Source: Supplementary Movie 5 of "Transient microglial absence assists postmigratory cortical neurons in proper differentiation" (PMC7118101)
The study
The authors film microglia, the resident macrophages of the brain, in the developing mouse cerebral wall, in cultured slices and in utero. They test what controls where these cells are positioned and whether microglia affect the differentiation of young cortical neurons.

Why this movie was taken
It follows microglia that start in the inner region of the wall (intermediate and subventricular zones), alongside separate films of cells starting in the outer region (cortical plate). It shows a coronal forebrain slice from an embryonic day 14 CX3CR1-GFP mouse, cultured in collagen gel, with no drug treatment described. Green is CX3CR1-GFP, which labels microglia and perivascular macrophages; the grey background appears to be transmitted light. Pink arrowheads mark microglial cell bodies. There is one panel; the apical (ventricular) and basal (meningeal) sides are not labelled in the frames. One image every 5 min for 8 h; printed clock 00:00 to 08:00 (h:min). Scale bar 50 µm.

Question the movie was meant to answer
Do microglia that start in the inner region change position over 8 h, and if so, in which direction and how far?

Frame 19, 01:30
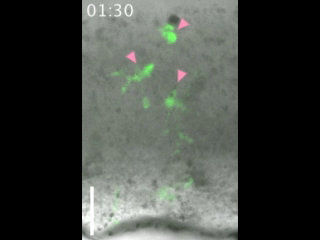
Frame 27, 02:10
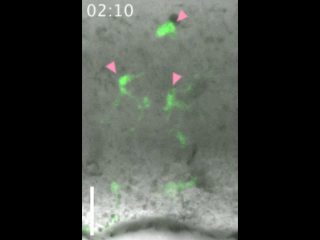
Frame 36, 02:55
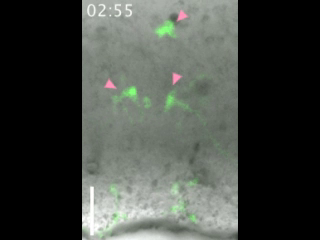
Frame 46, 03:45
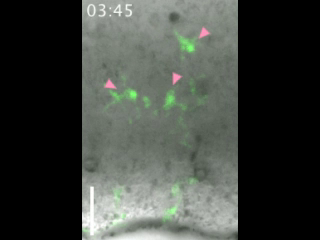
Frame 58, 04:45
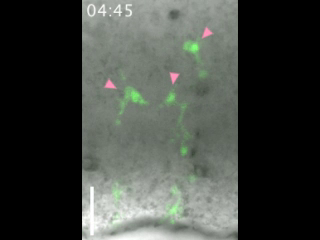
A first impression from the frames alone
A bulb left at an old process site persists for hours, acts alive, and is later reached and reabsorbed by its cell. Seen: after the outward jump of the soma the beaded link vanishes by 01:10. The bulb stays almost fixed, changes shape, briefly extends its own process near 02:40, touches the soma at 03:20 and 04:05, and merges with it by 04:45. The soma had meanwhile moved away sideways and come back toward it. Inference: the bulb may be an anchored outpost joined by a tether too thin to resolve, and it may bias the soma's return. A temporarily separated fragment that refuses with its cell would be more surprising. Chance return, or a link lying out of focus, is the simple alternative.

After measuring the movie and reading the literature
A microglial bulb stays put while its cell wanders
In one mouse embryo brain slice, a small bulb at the end of one microglial cell stayed nearly in place for about three and a half hours while the cell body moved off and came back; a thin link to the cell could be seen in many but not all frames, and the bulb finally disappeared into the cell body.

This concerns one bulb of one cell in one film. Whether bulb and cell body shared cytoplasm throughout, and whether the bulb influenced the cell's path, cannot be tested here; both need a membrane label, depth sections, bleaching or ablation.

The bulb is real. At 00:45-01:05 it is the lower end of an elongated microglial cell, connected by a beaded strand. Until 04:25 its centre stays within about 3 um in the image, while the cell body moves from about 44 um above it, to one side, then to within 12-16 um. Nearby tissue texture may have shifted by about 6 pixels in the same period, so 'anchored' is a reading and the bulb may have slipped a little. From 04:30 cell and bulb form one outline, and by 04:55 the bulb's place is empty. Total green did not show that its contents entered the cell body.

The first reader's account needs two changes. The link did not vanish for good at 01:10. Of 40 frames from 01:10 to 04:25, the bulb was fused with the cell body in 5 and had a link stronger than in any other tested direction in 20, some of them marginally; in 15 no link was found. A faint column crosses the gap from 01:15 to 01:40 in averaged images, and a distinct process reaches the bulb from 02:10 to 02:40. The longest spells without a clear link are about 25 and 35 minutes. Second, the process attributed to the bulb near 02:40 looks like the cell's own process passing it.

The best reading is a swollen ending of one cell on a strand that this small, compressed film often fails to show, later withdrawn. Against it, the link was mostly missing from 02:45 to 03:15 although the gap was only 5-9 um. A brief true separation with refusion is therefore not excluded, but the film does not require it. A phagosome at a branch tip is also possible; no dark body was visible inside. The idea that the bulb drew the cell back is unsupported.

A second stationary bulb was reached by a cell body at about 05:35, but lay among processes of two cells, so it is not a repeat. None was seen in five other films at sampled frames; my automatic scan missed the known bulb, so repetition is essentially untested.

The source paper scores cell-body positions. Fig. 2 and the supplementary text for live imaging show trajectories only. The nearest paper I opened describes branch-tip phagosomes in zebrafish being carried to the cell body. What is left as new is one ending's long stay, a modest detail.

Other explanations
(1) Truly detached fragment that refuses with its parent: about 10%. For: no link found in 15 of 40 frames. Against: links before, between and after those spells; no membrane or z-data, so it is not excluded. (2) Part of another cell at a different depth: about 7%. For: the neighbour about 20 px to the right sends processes towards the bulb (frames 26, 41-45), and a second bulb has unclear ownership. Against: continuous with its cell at 10-14; lost into it at 58-60. (3) Branch-tip phagosome later joined to the soma: about 8%. For: two-lobed or hollow look in some frames, only a few pixels wide; known in zebrafish. Against: no dark body in the blue channel, and no travel to the soma for 3.5 h. (4) Artefact: rejected for the bulb itself; chroma blocks and compression can hide the link or smear weak false links.

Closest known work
Nearest opened: PMC9674339 (passages): zebrafish microglia form phagosomes at tips of branches averaging 20 um, then transport them to the cell body. Same: a body at a branch end, finally at the soma. Differs: fish, films of minutes, known cargo, the ending travels to the cell. Left as new: only the long stay (about 3.5 h) of one near-stationary ending in an embryonic mouse slice, and repeated contact with its soma. PMC7982483 (passages): review of microglial live imaging including embryonic cortex slices; process extension and retraction are established; no anchored-bulb passage returned. Swinnen 2013, cited there, not opened. PMC13365027 (keyword passages): mobile aged microglia; nothing on tethers returned. Not opened, abstracts only: PMC11473597, migrasomes at junctions or tips of retraction fibres; PMC11790904 and PMC7490296, saltatory neuron migration.

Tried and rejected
Cumulative phase-correlation drift was unreliable; replaced by masked registration, which itself suggests about 6 px of background shift in y that the bulb did not follow. Green conservation at merging: inconclusive. Dark body in the bulb: none seen. Rotated-corridor link score: frames 15-21 and 26-33 above null p95, but 34-40 mixed (3 of 7 above in mean, none in the 10th percentile) and 43, 44, 46 not above; its null lacks a second bright object, so it favours links. Automated satellite scan: missed the target bulb, so its results elsewhere carry no weight. Second bulb near (74, 203), frames 54-68: gap 9-18 um at 60-67, reached by the upper soma at 68-70; it lay among the neighbour's processes at 40-50, so its owner cannot be told and it is not counted as a repeat.

